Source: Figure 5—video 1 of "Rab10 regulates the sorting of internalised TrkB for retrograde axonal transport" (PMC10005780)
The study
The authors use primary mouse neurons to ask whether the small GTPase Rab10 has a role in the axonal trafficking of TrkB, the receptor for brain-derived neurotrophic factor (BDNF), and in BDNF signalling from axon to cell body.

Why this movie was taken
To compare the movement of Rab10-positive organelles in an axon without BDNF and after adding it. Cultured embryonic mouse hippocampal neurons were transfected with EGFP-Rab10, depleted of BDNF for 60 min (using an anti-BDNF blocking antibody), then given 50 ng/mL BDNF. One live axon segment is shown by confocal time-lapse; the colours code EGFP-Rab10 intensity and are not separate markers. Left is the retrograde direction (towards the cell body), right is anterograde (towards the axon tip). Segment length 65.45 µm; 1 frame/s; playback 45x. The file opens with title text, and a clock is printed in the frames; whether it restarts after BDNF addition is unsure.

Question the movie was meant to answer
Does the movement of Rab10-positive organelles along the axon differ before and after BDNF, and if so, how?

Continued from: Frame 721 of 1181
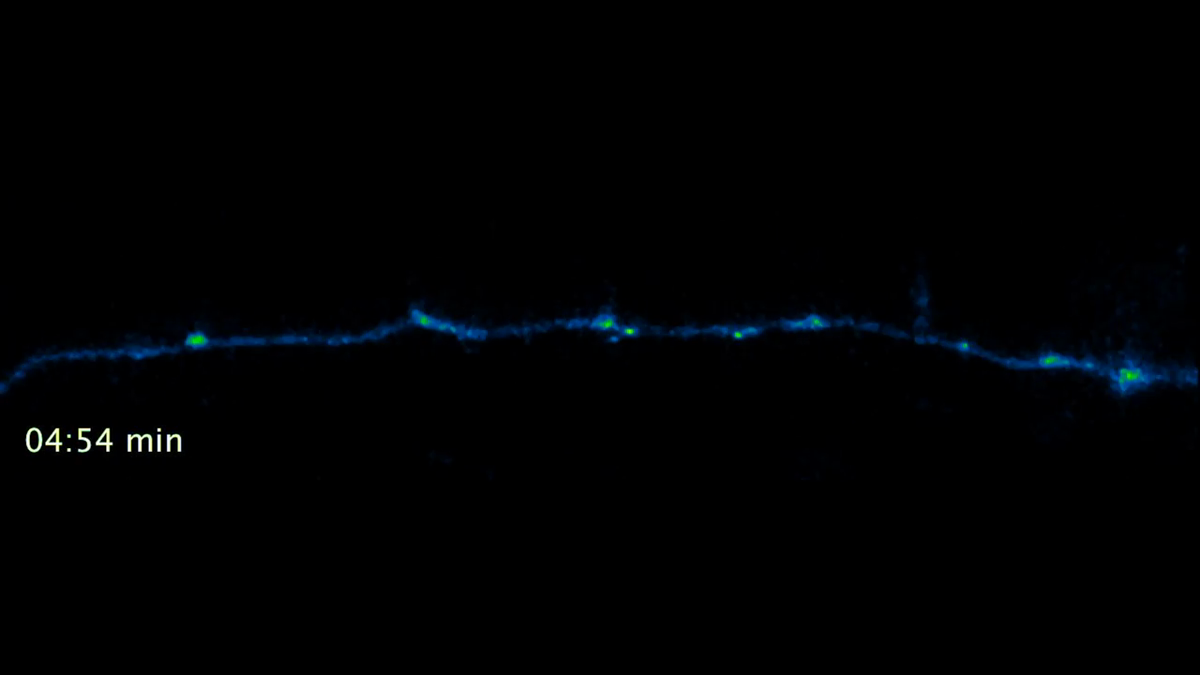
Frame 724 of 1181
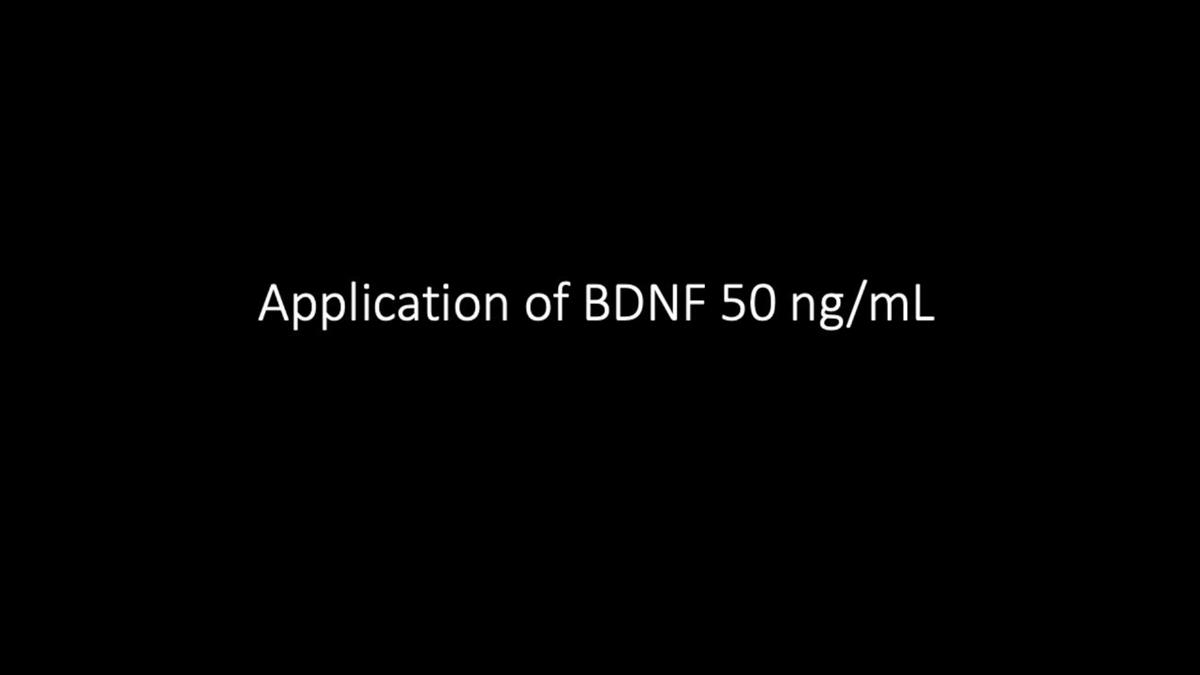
The axon has been BDNF-depleted in everything shown so far: the caption announcing 50 ng/mL BDNF comes only now. Because the minutes after the clock reset repeat those before it, the baseline is one recording of about five minutes shown twice, not two samples.

In its last 3 s, the main resident Rab10 sites and the side process stay put, and a small focus between the bend and the mid-axon pair could be a passing carrier or local brightening. The baseline against which BDNF must be judged is therefore bright parked stores, in-place changes in Rab10, filopodium-like growth and several dim carriers, nearly all running toward the soma.

In other neurons, BDNF activates surface TrkB within minutes, and internalisation and sorting into retrograde carriers follow, so a Rab10 response may be delayed. More somaward runs would strengthen the existing bias and support coupling to the TrkB route; outward runs would be the more conspicuous change, because this baseline has almost none.

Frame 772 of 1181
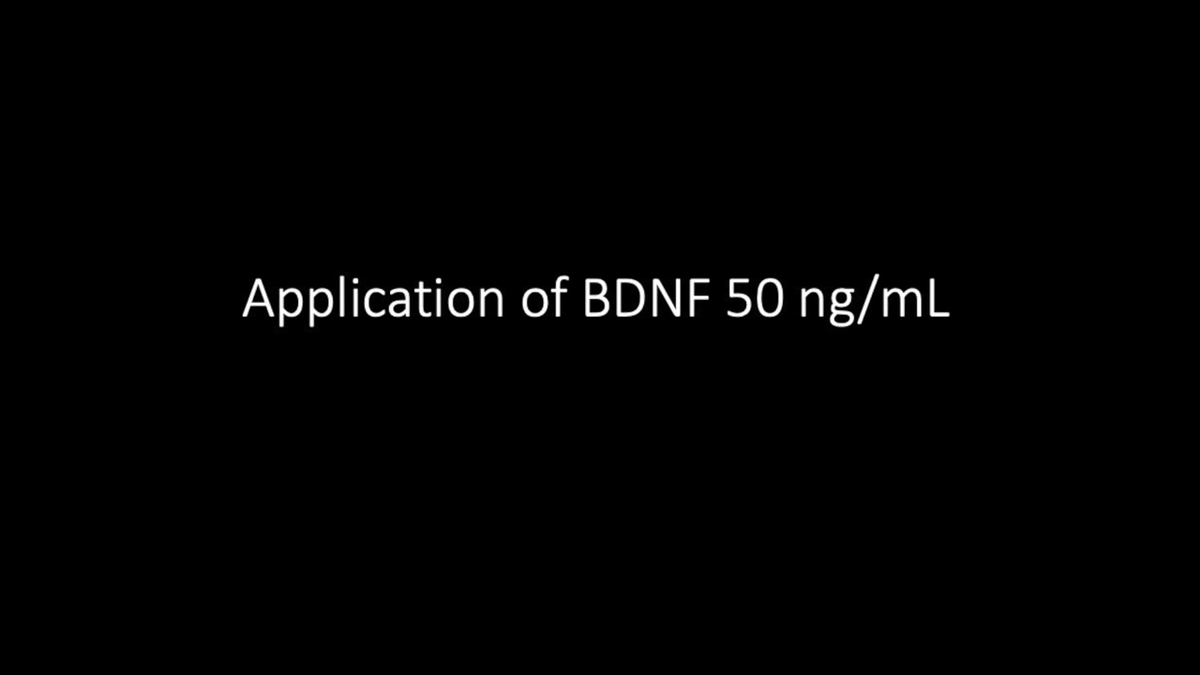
The axon stays out of view while the BDNF caption is held, so there is no evidence yet that its Rab10 organelles respond. With no clock on the caption, the delay between ligand addition and the next recording is unknown, and an early response could be missed.

At 50 ng/mL, roughly 2 nM for the BDNF dimer, the dose should be enough to engage most surface TrkB, provided leftover blocking antibody does not capture much of it. If BDNF was added to the whole dish, which is likely, TrkB on the soma, dendrites and axon would all be stimulated, so a change here need not start in this segment.

Signalling could free parked organelles, swap or activate motor adaptors, or load more Rab10 onto carriers already moving. Release would empty resident sites; biased motor use would change run direction; Rab10 loading would reveal new moving spots while the parked stores remained.

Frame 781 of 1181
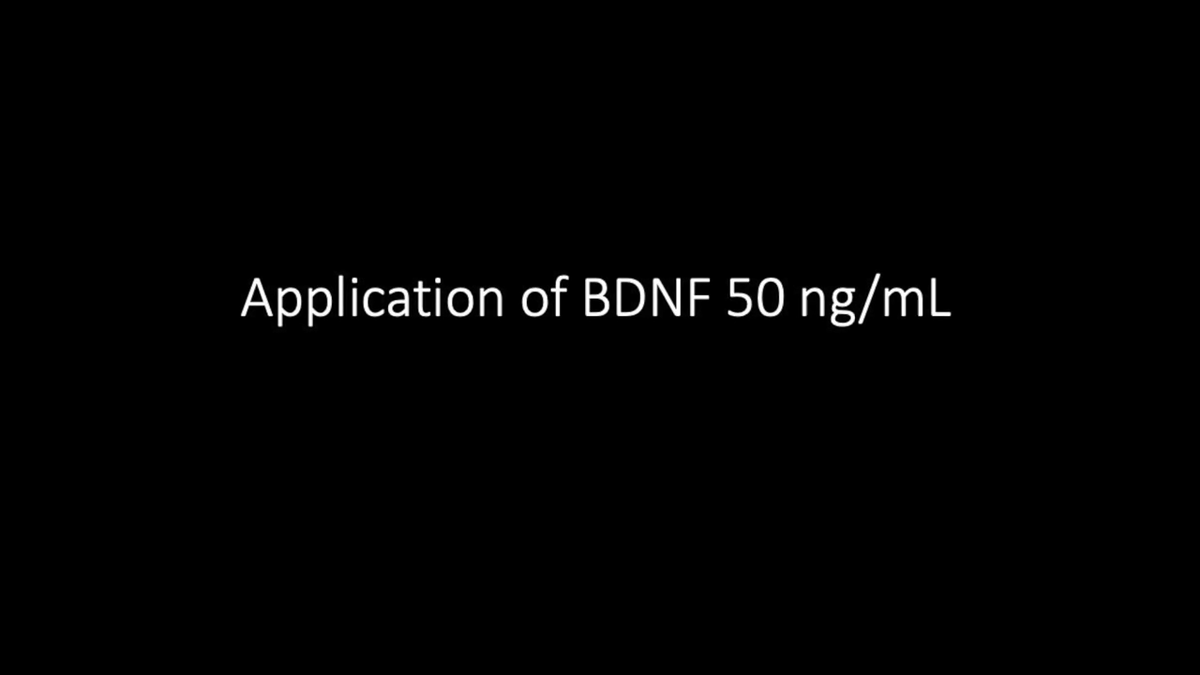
The axon is still out of view behind the unchanged BDNF caption, so these frames neither support nor weaken any of the three possible responses.

When the axon returns, elapsed time will have changed along with ligand. Adding BDNF can also disturb the medium and the focus, and longer imaging can bleach EGFP-Rab10 or stress the axon. Dimmer or rearranged parked spots would therefore be weak evidence for TrkB signalling. The direction of the dim carriers is a better readout: at baseline they ran from about 7 to 36 µm, almost all toward the soma, so repeated runs of several micrometres toward the tip would mark a real departure. Even then, one axon with no visible vehicle control could suggest a BDNF effect but not prove it.

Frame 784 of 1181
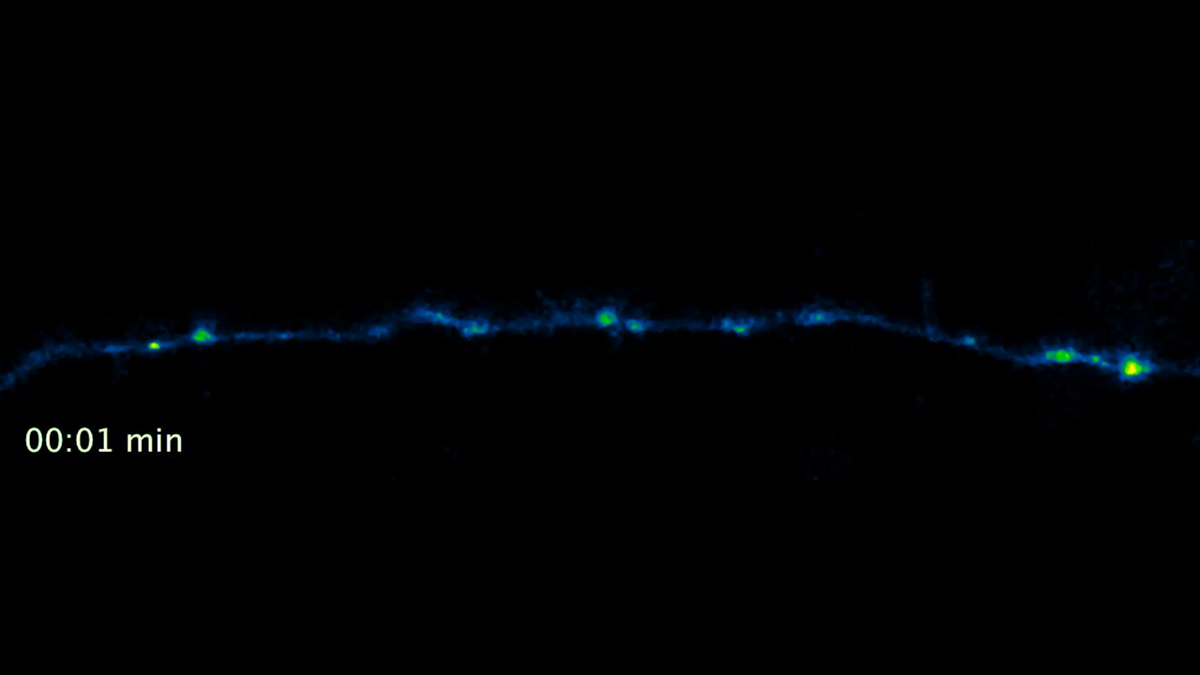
The axon begins its BDNF recording with its Rab10 stores still in place, so ligand has not emptied them by this first view. The spot near the cell-body end, the mid-axon pair and both tip-side sites are recognisable in the baseline order, and the small membrane between the tip-side sites is visible again. The side process also persists at roughly 3 µm. This is therefore the same segment with little gross disturbance, making later comparison with baseline more reasonable.

A small, compact Rab10 focus lies about 2.5 µm somaward of the spot near the cell-body end. It could be a carrier caught in transit, or the dim resident membrane seen near there early on, now richer in Rab10 or in better focus; one view gives no speed or direction. The clock reads 00:01, but this probably counts from the start of recording, so TrkB may have been signalling for longer.

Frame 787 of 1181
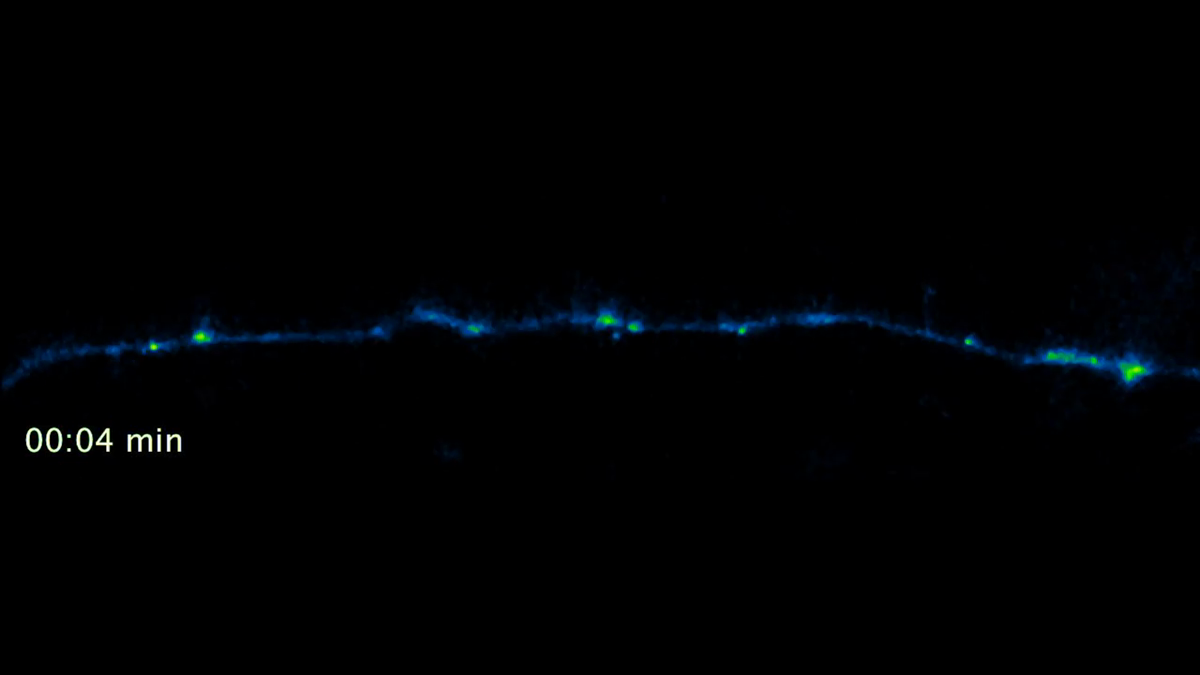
The axon's Rab10 organelles stay parked through the first seconds of the BDNF recording, with no visible run in either direction. The compact focus somaward of the spot near the cell-body end has not moved in 3 s, when a 1 µm/s carrier would have covered about 3 µm. That weakens my suggestion of a carrier caught in transit and favours a paused or resident membrane.

The small membrane just tipward of the side process becomes a sharper focus without shifting, while the outermost tip-side site loses its bright peak. Both changes are local, and their size is within the flicker seen at baseline, so focus or small membrane shifts within a varicosity could explain them as well as Rab10 loading or release.

Three seconds is too short to judge the BDNF response, particularly as TrkB internalisation and sorting usually take minutes. It does show that ligand has not set these parked stores moving by the time recording starts.

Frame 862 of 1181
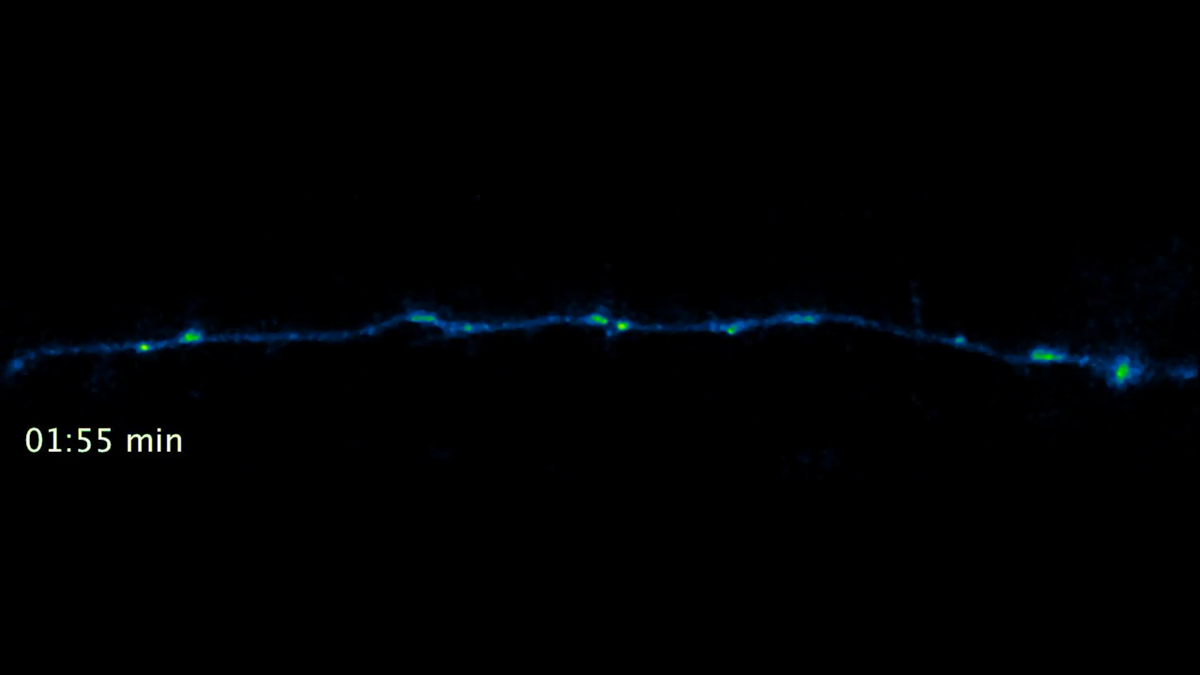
In the first minute of the BDNF recording the axon still sends Rab10 toward the cell body, as it did without ligand. A carrier emerges from the tip-side patch by about 00:10–00:15, slows at about 00:30–00:40 between the side process and the next bright site somaward, then passes that site and fades about 17 µm closer to the soma by about 01:00. Its average of about 0.3 µm/s includes the slow stretch, so dynein with pauses or opposing motors is likely. BDNF has not yet changed the direction of traffic, and a delay would fit the time needed for TrkB to be internalised and signal.

The larger Rab10 organelles stay parked: the pair near the cell-body end, the mid-axon pair and the tip-side sites share only a drift of about 0.5 µm. The focus somaward of the cell-body-end spot keeps its 2.5 µm spacing for 111 s, so it is resident.

In the bend, the somaward focus brightens in place by 01:55 without a traceable move from the tipward one. The outermost site again turns hazy and refocuses, as at baseline. A thin process beside the mid-axon pair, clearest at 00:22, is gone by 01:19, probably a short-lived filopodium.

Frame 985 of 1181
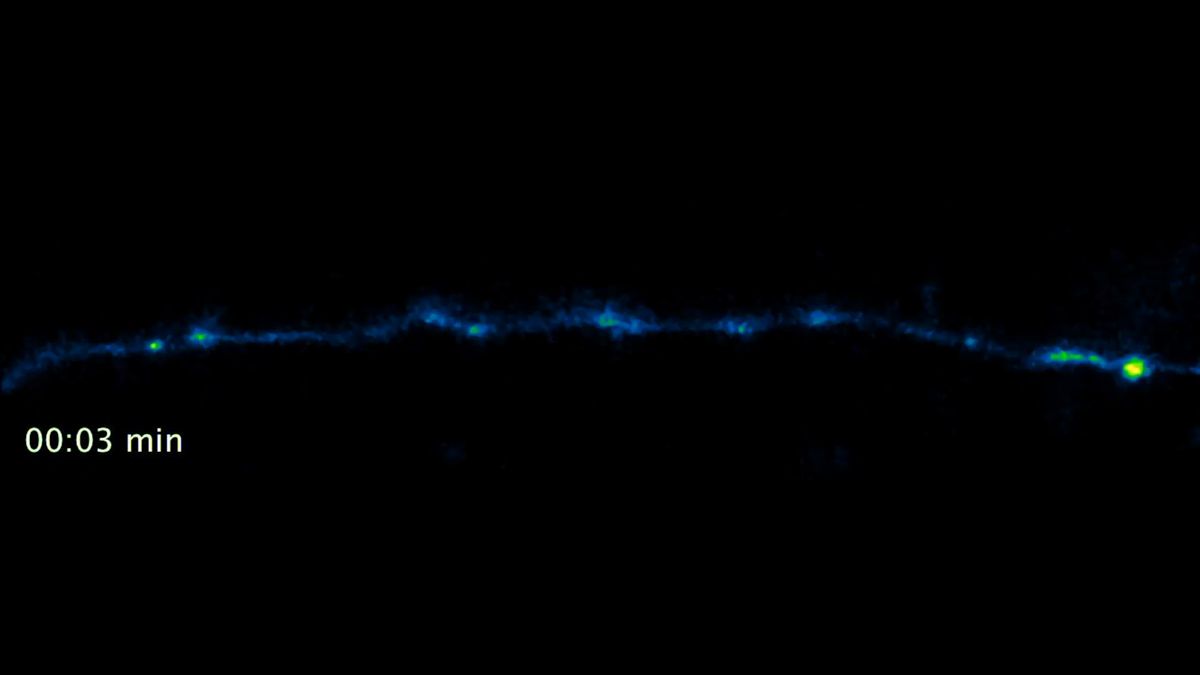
The axon now sends Rab10 carriers toward its tip, the opposite of the baseline bias. From about 02:21 to 02:51 one enters from the soma side, crosses about 34 µm at roughly 1.1 µm/s, passing the cell-body-end pair and the bend, and is lost at the mid-axon pair, where it may stop or merge. A shorter outward run covers about 7 µm at 03:21–03:33, tipward of mid-axon, and from 04:06 another enters from the soma side and advances about 19 µm by 04:45 at about 0.5 µm/s. Plus-end-out microtubules would make these kinesin-driven. Only a weak, slow somaward track of about 6 µm remains, at 01:54–02:30. A shift this late in the recording is consistent with BDNF engaging outward motors on a mobile Rab10 pool, although the motors and TrkB are not seen.

Between the mid-axon pair and the next site tipward, a small membrane creeps about 2 µm somaward from about 03:35, pauses near 04:10, then returns tipward by 04:50, suggesting opposing motors on one organelle.

The larger stores stay parked, so the ligand recruits a subset rather than emptying them. At the very end the clock returns to 00:00–00:03 with the same blurred first view, apparently a replay; its bright outermost site and longer neighbouring patch belong to that view, not to a new rearrangement.

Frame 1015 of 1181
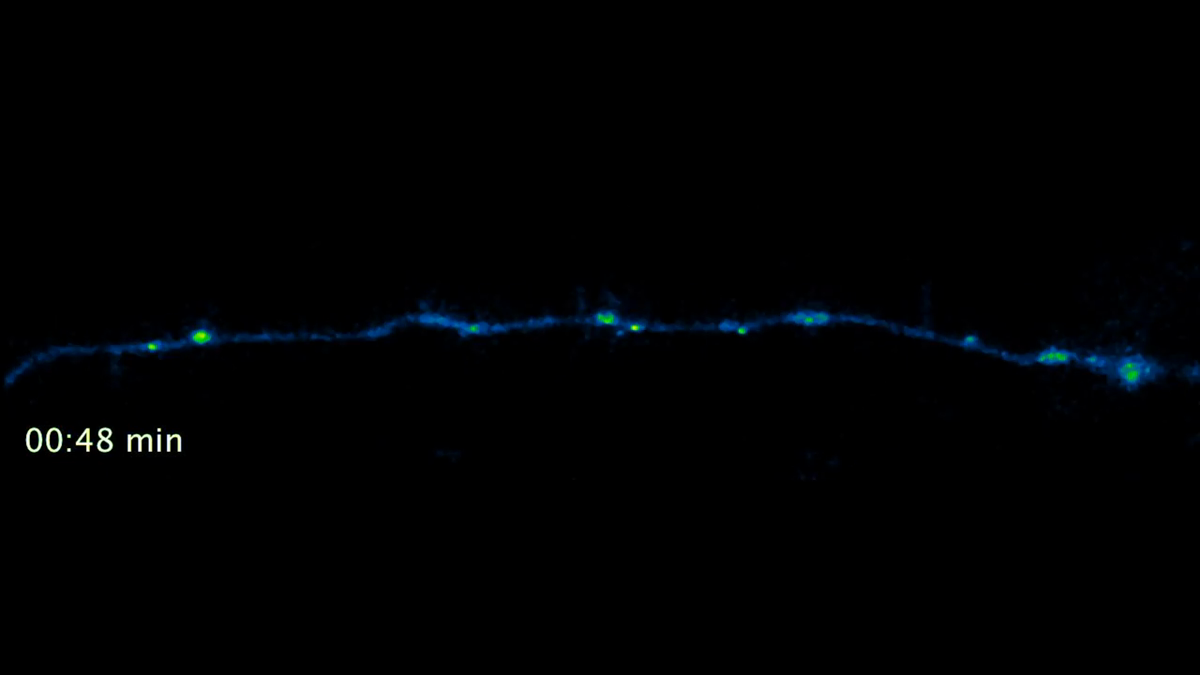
The axon is again in its first BDNF minute, because the film is repeating the recording from its start, and the same retrograde Rab10 carrier makes its run. It leaves the tip-side patch by about 00:10–00:15, slows between the side process and the next bright site at about 00:30–00:40, and is nearly at that site by 00:48, some 14 µm closer to the soma. Repetition confirms the path but does not make it a second carrier. Its direction matches the depleted axon, so at this early time BDNF has not reversed traffic.

The foci near the cell-body end, the mid-axon pair and the tip-side sites stay put, and the dim focus between the two tip-side sites is also resident.

By 00:09 the outermost site loses its compact peak and the neighbouring patch shortens, while the mid-axon foci and shaft sharpen. These opposite changes fit the focus settling at the start of the recording better than transport, and focus may also contribute to the outermost site's other haze.

Beside the mid-axon pair, the thin process is clear at 00:18 and has largely faded by 00:48. It is the same short-lived filopodium as before, not a regrowth.

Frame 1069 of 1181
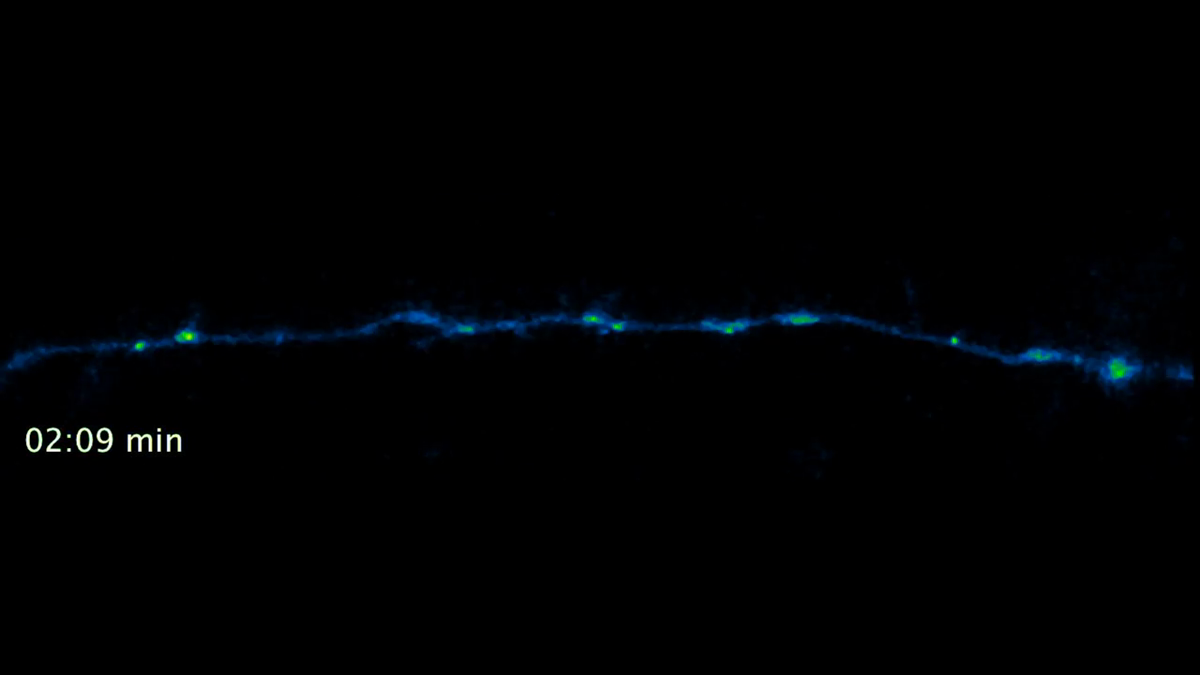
The axon's Rab10 carriers are in the lull between the early retrograde run and what follows in this five-minute BDNF recording, which is being shown again; these views are at 00:48–02:09, not seven minutes after it began. The retrograde carrier reaches the site tipward of mid-axon and fades by about 01:00. From about 01:54 a weak track creeps somaward a few micrometres from close to the same site, slow enough for opposing motors or local membrane movement. No outward run of several micrometres is evident yet.

The larger organelles remain resident stores. They drift together by about 0.7 µm toward the soma, and the small membrane near the tip-side process keeps its 2.4 µm distance from that process, so this shared shift is not dynein-driven transport.

Rab10 signal fluctuates in place. The elongated tip-side patch is strongest at 01:42 and weak by 02:09, while the small membrane does the reverse. Out-of-step changes make bleaching alone unlikely, but focus, membrane shifts or Rab10 exchange remain possible. A dim spot in the bare stretch tipward of the cell-body-end pair is also faintly present at 01:15, so it is probably resident.

